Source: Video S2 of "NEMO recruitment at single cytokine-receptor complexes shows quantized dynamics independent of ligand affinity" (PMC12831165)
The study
The authors stimulate human cells with recombinant IL-1β from several mammalian species, expected to differ in affinity for the human receptor, and film the signalling complexes inside the cells.

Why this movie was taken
It is part of the long time courses in living cells. The cells are probably A549, a human line with EGFP fused to the endogenous NEMO gene by CRISPR-Cas9. NEMO is part of the IKK complex; the greyscale signal is EGFP-NEMO, and bright puncta of it are used as the readout of cytokine receptor complexes. One panel, 60x objective. The clock runs from 0 to 360 min, one frame about every 3 min. Methods describe stacks of eight planes 0.5 µm apart; how they are displayed is not stated. The IL-1β species and dose in this file are not stated, and no scale bar is visible in the frames supplied.

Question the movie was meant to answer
Does the distribution of EGFP-NEMO in the cells change after IL-1β, and if so when, where and for how long?

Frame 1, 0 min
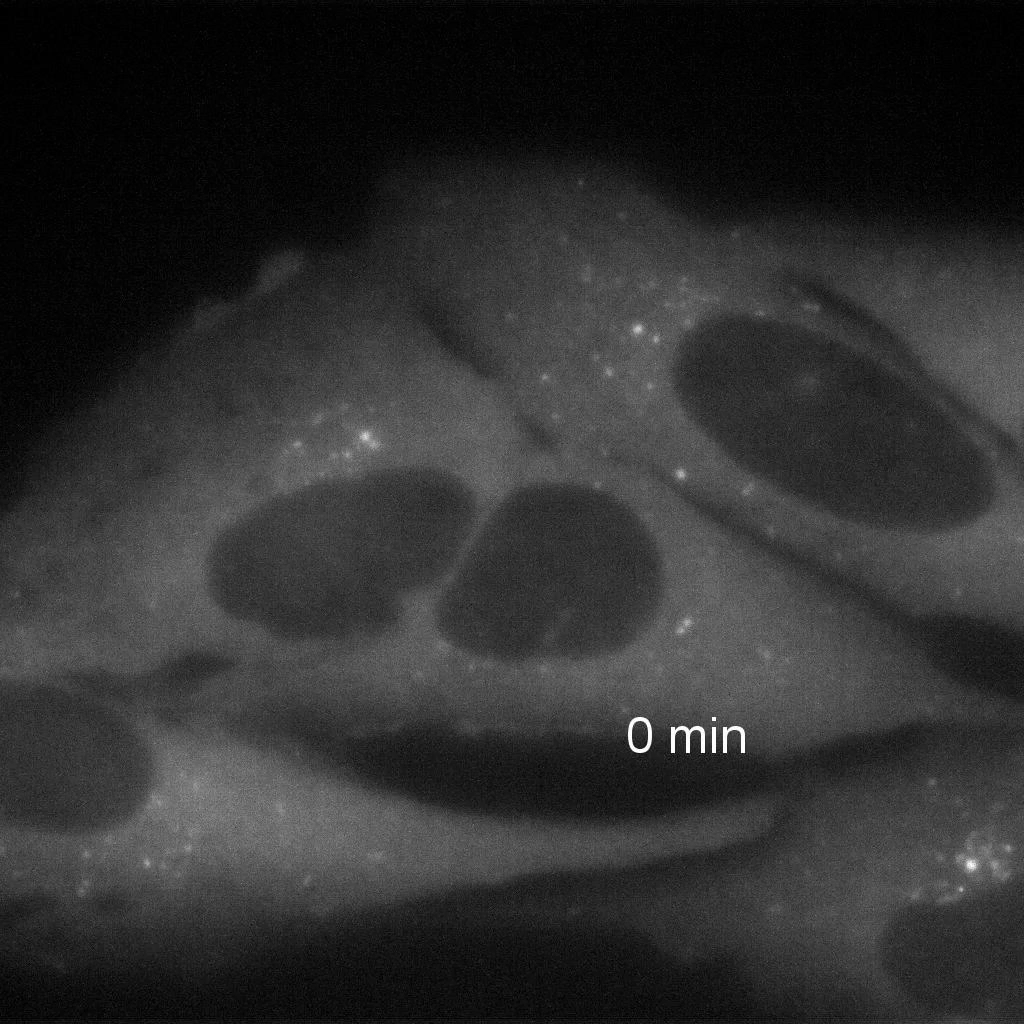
These are epithelial-type cells, probably A549, whose own NEMO carries EGFP. NEMO is the regulatory subunit of the IKK complex. From other work, IL-1β draws IL-1R1 and IL-1RAcP together at the plasma membrane, and MyD88, IRAKs and TRAF6 assemble beneath them. K63- and M1-linked ubiquitin chains are built there, and NEMO binds these chains, concentrating IKK so that it is activated. IKK then marks IκBα for destruction and frees NF-κB to enter the nucleus. Each receptor complex can therefore appear as a spot of NEMO against the cytosolic pool, and the experiment asks when such spots form and how long they last, which should depend on how well the ligand holds the receptor.

At clock 0 the system looks close to rest: most NEMO is spread through the cytoplasm and the nuclei are much dimmer, as expected for unrecruited IKK. Several cells already contain puncta, mostly clustered beside the nucleus rather than scattered across the cell. These are probably autofluorescent lysosomes or other pre-existing vesicles, though NEMO-bearing structures cannot be excluded. Whether ligand is already present is not stated, so this pattern is the baseline that any new, dispersed puncta must exceed.

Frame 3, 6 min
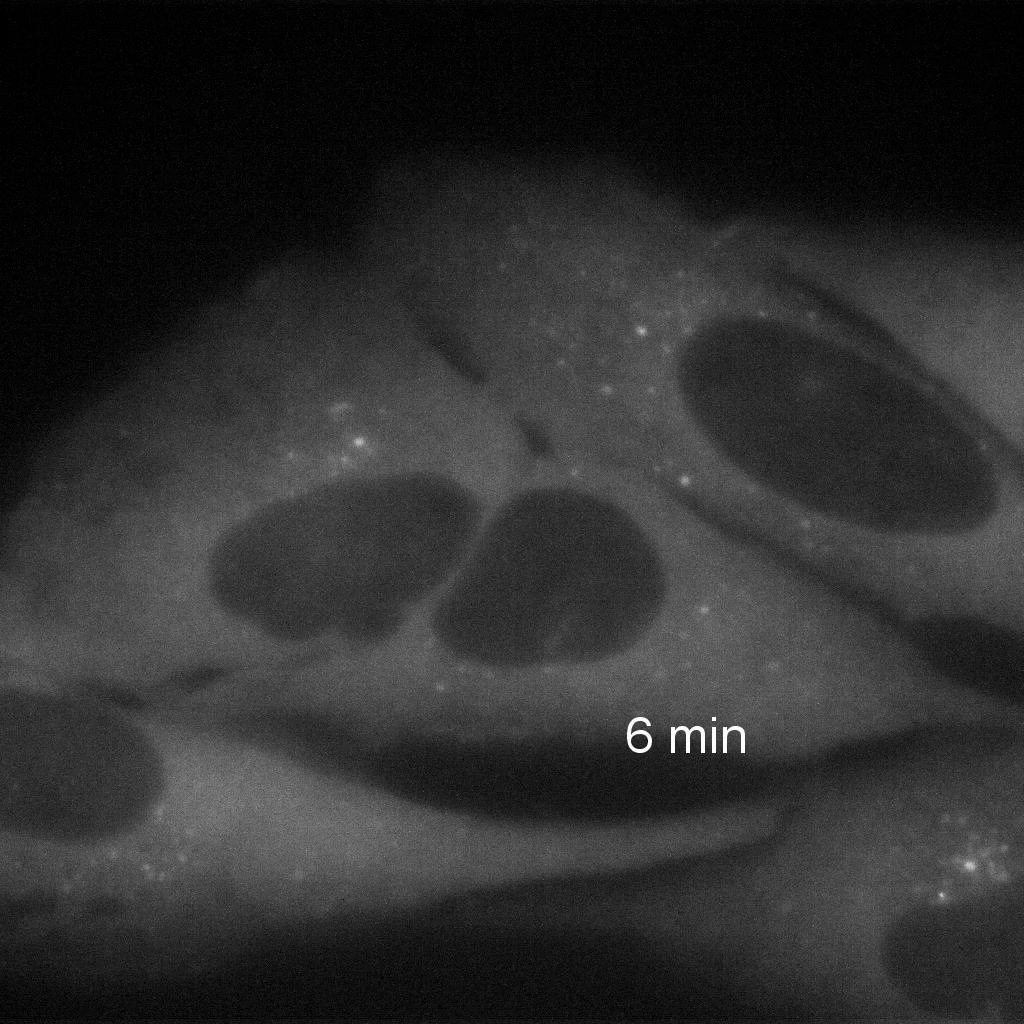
The cells have not visibly begun to recruit NEMO in these six minutes: it remains spread through the cytoplasm, the nuclei stay dim, and no new field of dispersed puncta has formed. If anything, the cells show fewer and fainter puncta than at the start, most clearly in the cluster above the lobed nucleus. The brightest members of the perinuclear groups persist through both steps, shifting only slightly. This fits the earlier guess of pre-existing vesicles, though it does not rule out long-lived NEMO assemblies. The thinning could come from vesicles moving out of the sampled depth, bleaching of autofluorescence or a small focus change, so it is not evidence that NEMO complexes are dissolving.

In other IL-1 studies, NEMO puncta appear within minutes of ligand binding. Their absence here probably means that ligand has only just been added or has not yet built enough ubiquitin chains at receptors to make NEMO clusters detectable. The left-hand cell's small marginal protrusions also fade, as ordinary edge remodelling could explain.

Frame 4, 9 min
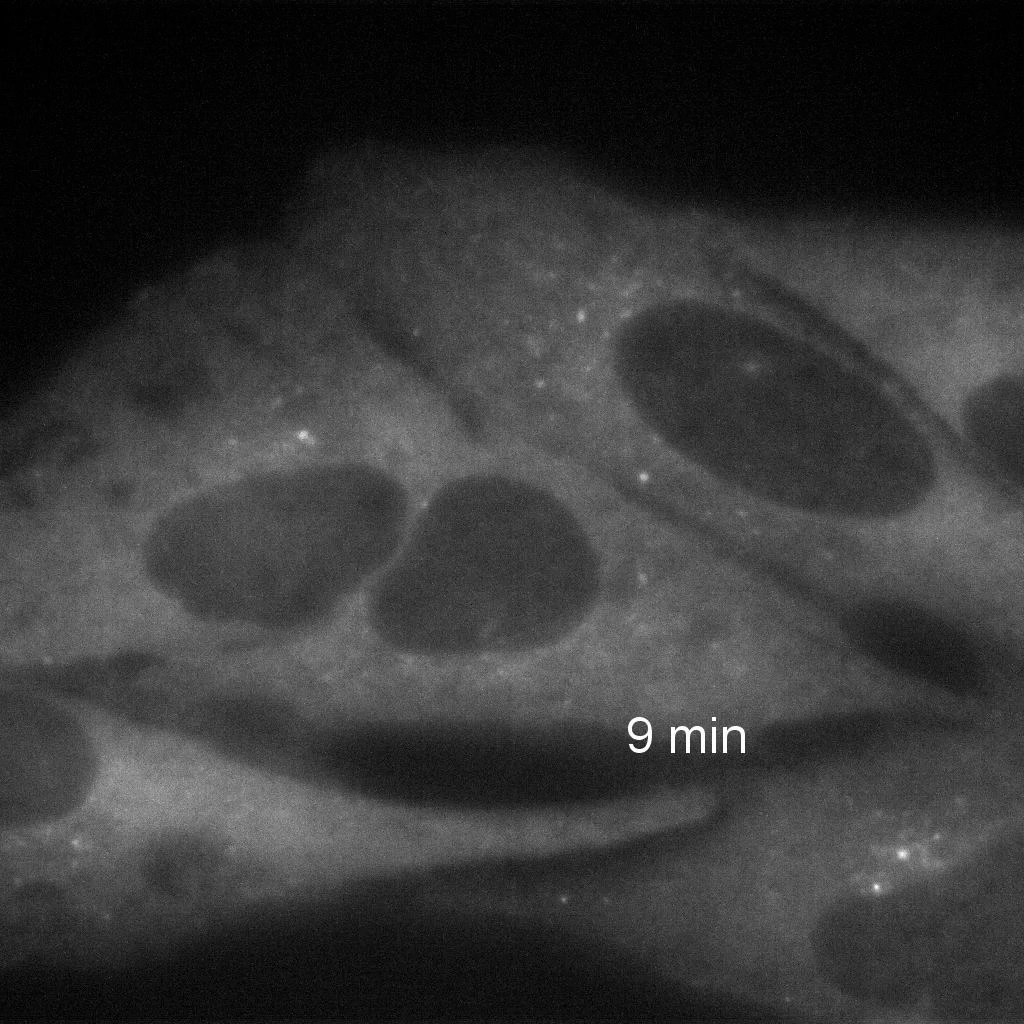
The cells still show no clear burst of NEMO recruitment: NEMO remains mostly cytosolic and the nuclei stay dim. The main bright puncta keep nearly the same positions relative to their nuclei, including the pair beside the lower-right nucleus, so these look like the same structures carried over from baseline. A few faint spots appear elsewhere, one in the cleft between the paired nuclei, and the cytoplasm looks more mottled. These could be the first small NEMO assemblies, but they are too few and weak to call a response.

All the cells shift together while cytoplasm and nuclei both brighten, so a change of stage position and focus, rather than migration or NEMO entering nuclei, explains most of the difference. It may also explain the smoother outline of the lobed nucleus and the dim rounded areas now seen in the cytoplasm, although vacuoles are possible. Such a disturbance could accompany ligand addition, but that is a guess. If so, recruitment should be timed from about here, not from clock zero.

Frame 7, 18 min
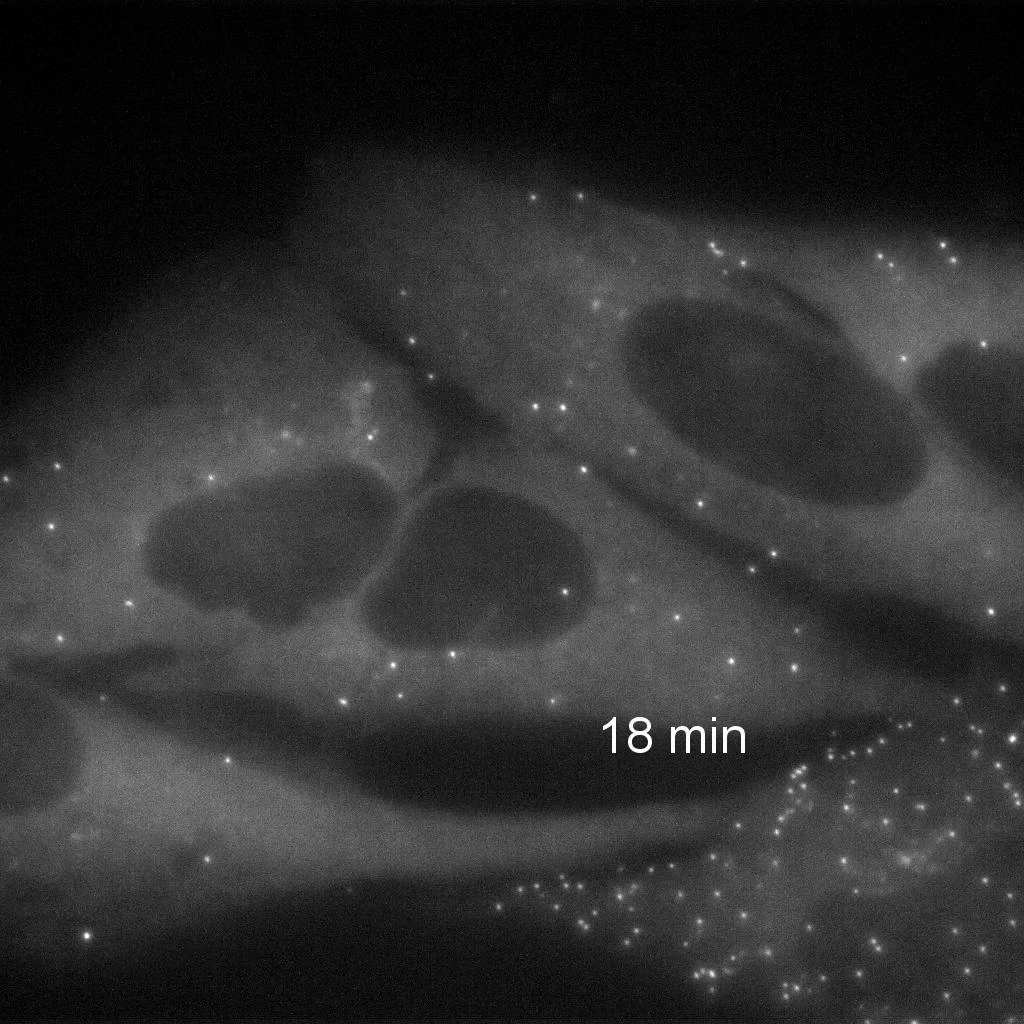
The cells have now responded: NEMO is leaving its diffuse cytosolic pool to form sharp, dispersed puncta, as expected if IL-1 receptor complexes have built ubiquitin chains that capture it. The lower-right cell does this abruptly, with about 50 bright puncta by 12 min where there were almost none at 9, and adds only about a fifth more by 18. Its neighbours start with about 15 in the upper and in the central region and reach about 25 in each through 15 and 18 min. Since they probably received the same ligand, the contrast may reflect receptor number per cell, though adaptor levels or ligand access could also differ.

Several puncta in the central cell hold their places from 15 to 18 min, one of them over a nucleus, so these assemblies last minutes. They lie toward cell margins and over nuclei, which fits plasma membrane above or below. A focus shift may help reveal them, but not the continued additions.

The softer perinuclear clusters remain distinct, supporting pre-existing vesicles. Nuclei stay dim, so NEMO has not visibly entered them. The onset supports ligand arriving shortly before 9 min: in the study's companion film the field also jumps at 9 min, and puncta are already visible in that frame.

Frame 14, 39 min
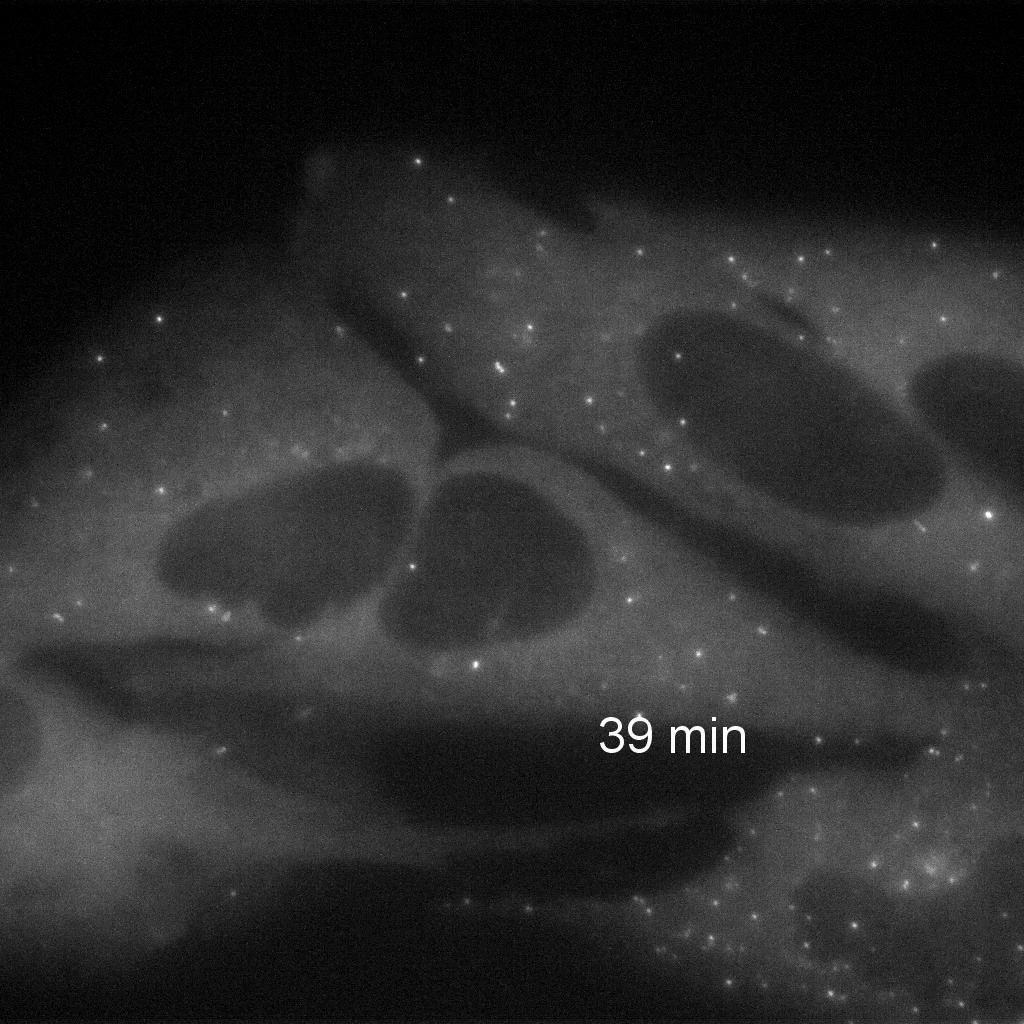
The NEMO response reaches its peak and then begins to turn over, and the cells are not in step. The lower-right cell, first to respond, holds its dense field longest near the top, with about 70 bright puncta at 27 min and still about 60 at 33, then drops to about 40 by 39 min. The upper and central cells keep gaining until about 30 min, when each region has about 40, and have lost few by 39; the upper cell's puncta now lie deeper in its cytoplasm and over its nucleus. In the early cell, deubiquitinases or receptor internalisation are probably ending complexes faster than new ones form, though a focus change could exaggerate the loss.

Single assemblies are long-lived: one over the central cell's right-hand nucleus stays throughout 18 to 33 min, and another near the cleft between nuclei from 27 to 39. Other puncta shift between frames, and some look doubled or elongated, as moving or clustering complexes would. In the early cell, bright puncta surround the older perinuclear cluster, perhaps through endocytic traffic, but no inward path can be followed.

Nuclei remain dim. The upper and central cells draw apart, widening the thin line between them into a broad cleft, and the lower-left cell's extension thins while its nucleus slides away, probably by retraction of cell margins.

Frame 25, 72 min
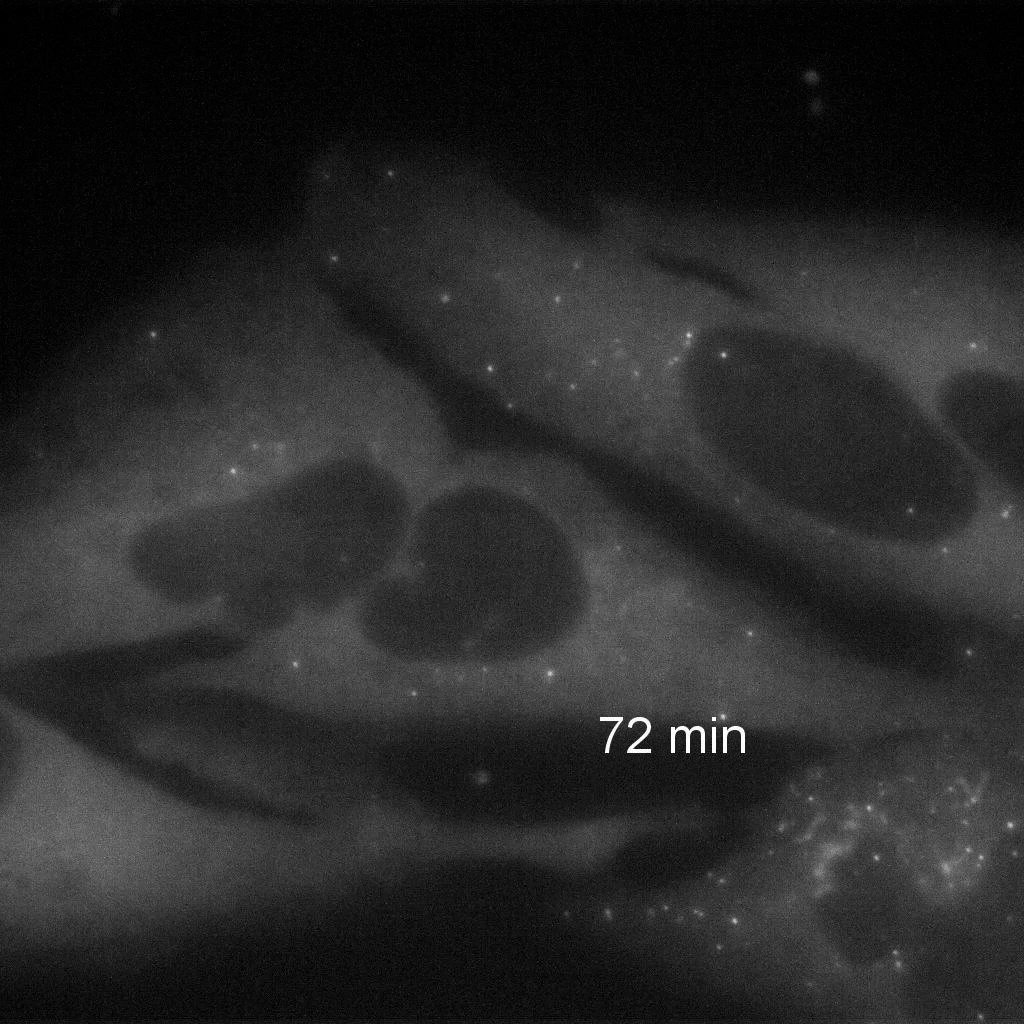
The cells are leaving the phase of dispersed NEMO assemblies, by different routes. In the early, lower-right cell, signal gathers beside the nucleus: the cluster that stood on one flank before any response regains its starting prominence by about 45 min, and by 51 a second group of clumped, elongated structures has appeared on the opposite flank and persists to 72, while spots thin across the lower cytoplasm and a row remains along one margin. Relative to the cytosol, the perinuclear signal ends only about 40% above its level before the response, so much of it may be older organelles rather than redistributed NEMO. The added part could be receptor complexes in endosomes that moved inward and merged, still carrying ubiquitin and NEMO, though autophagic capture or autofluorescent lysosomes could look similar.

The upper and central cells lose bright puncta steadily, from about 34 in each region at 39 min to about 20 or fewer by 72. Deubiquitination outpacing new assembly would explain this, with softer focus perhaps exaggerating it. Only the upper cell shows a hint of clustering, as small spots beside its nucleus.

Nuclei remain dim, so NEMO has not visibly entered them. The lower-left cell's margin separates from its thin neighbour from about 60 min, probably by ordinary retraction.

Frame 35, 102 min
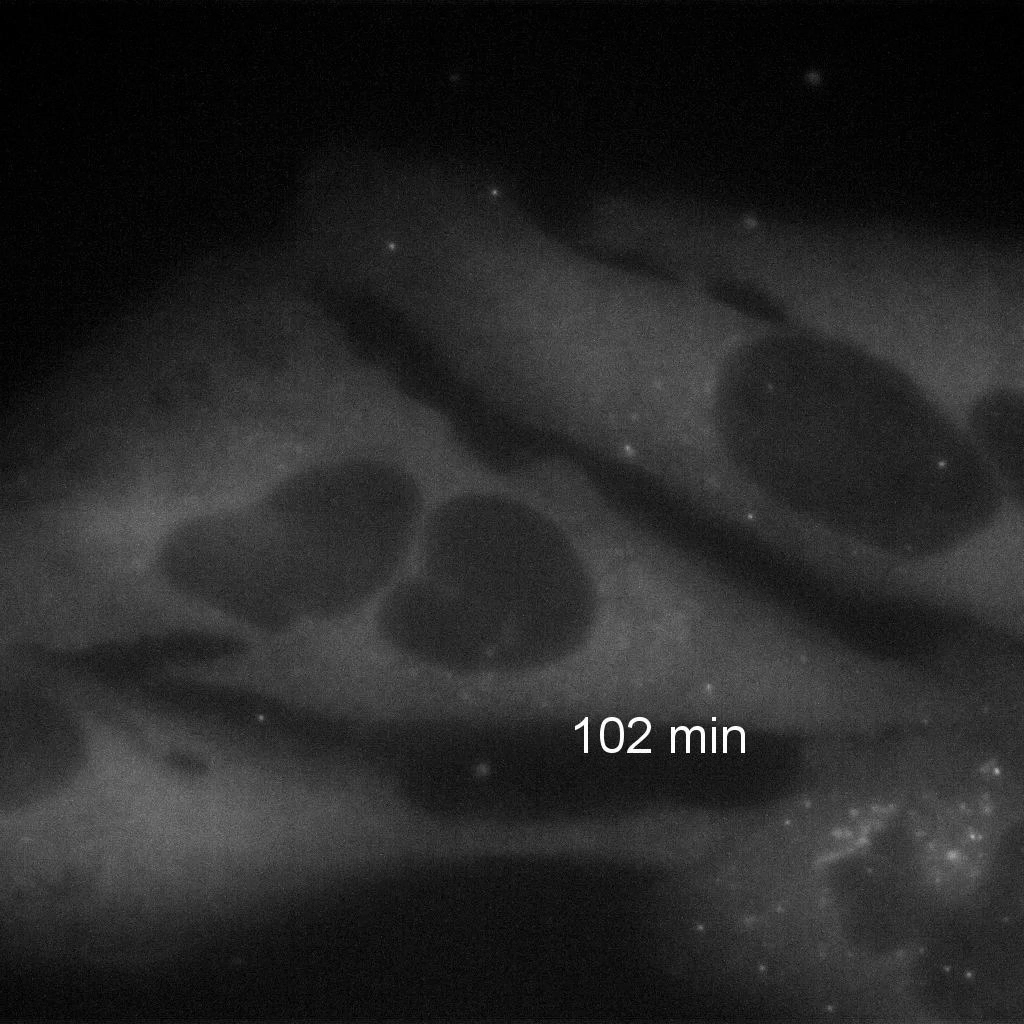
Most cells have nearly finished their first round of NEMO recruitment. The upper cell still carries about a third of its peak number of bright puncta at 78 min, mostly small ones near the nucleus, but only about ten or fewer from 93, and the central pair is almost bare by 102. Nuclear outlines and the lower-right cell's puncta remain visible, so lost focus alone is unlikely. Deubiquitinases have probably stripped the chains. In other work A20 mRNA peaks about 1 h after IL-1β, a suitable time, although in those mesangial cells extra A20 did not block NF-κB activation (PMC4673611). Receptor internalisation could also contribute.

The lower-right cell again differs: its perinuclear clusters persist, somewhat softer by 102, while the row of spots along its margin largely disappears. This fits peripheral complexes ending or moving inward while an internal pool lasts longer, though whether that pool carries NEMO or still signals is unknown.

Nuclei stay dim. They drift slightly in the same direction while the outer margins of the cells stay almost still, so the nuclei are probably being repositioned within spread cells rather than carried by migration. The lower-left cell's nucleus slides back into view and its gap mostly closes, so the earlier retraction was temporary.

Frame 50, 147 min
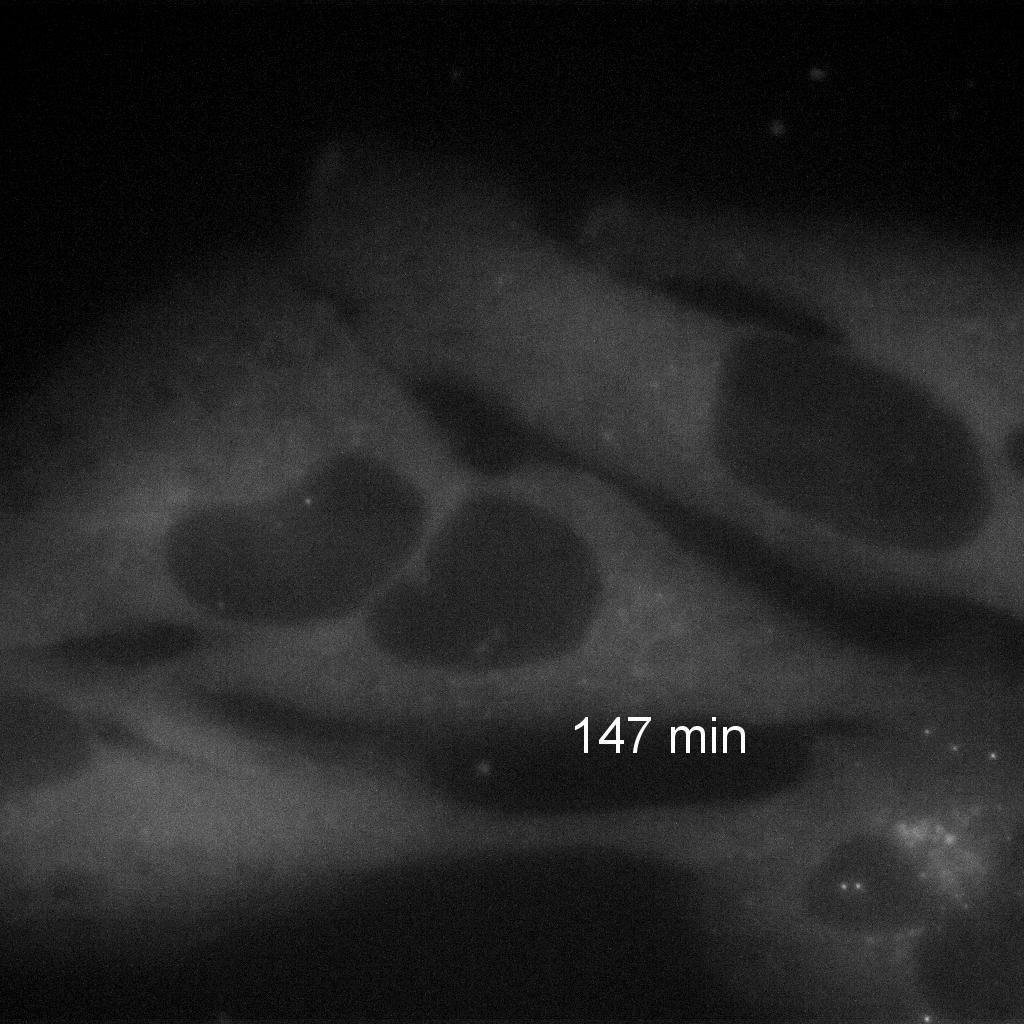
The cells have settled into a state with little NEMO recruitment, and the internal pool in the lower-right cell is consolidating. Its clusters, on two sides of the nucleus at 102 min, form an arc along the nuclear edge by 117. From 126 the far-side part draws into the patch on the other side, where a cluster has stood since before the response, while scattered cytoplasmic spots thin out. Endosomes, lysosomes or autophagic vesicles are probably being drawn along microtubules toward the centrosomal region, where late endosomes and lysosomes collect; how much NEMO they hold, and whether it still signals, is unknown.

Recruitment has not stopped completely. A few sharp spots come and go near this cell's upper margin, and from 135 min one or two spots lie over its nucleus, seen sometimes as a separated pair and sometimes as one or nearly one. They are probably new complexes on the membrane above or below, though a centrosome pair is possible. The upper and central cells stay almost bare with no second wave, which fits lasting negative feedback or few available receptors. Nuclei remain dim.

The upper and central cells spread together, narrowing the far end of their gap.

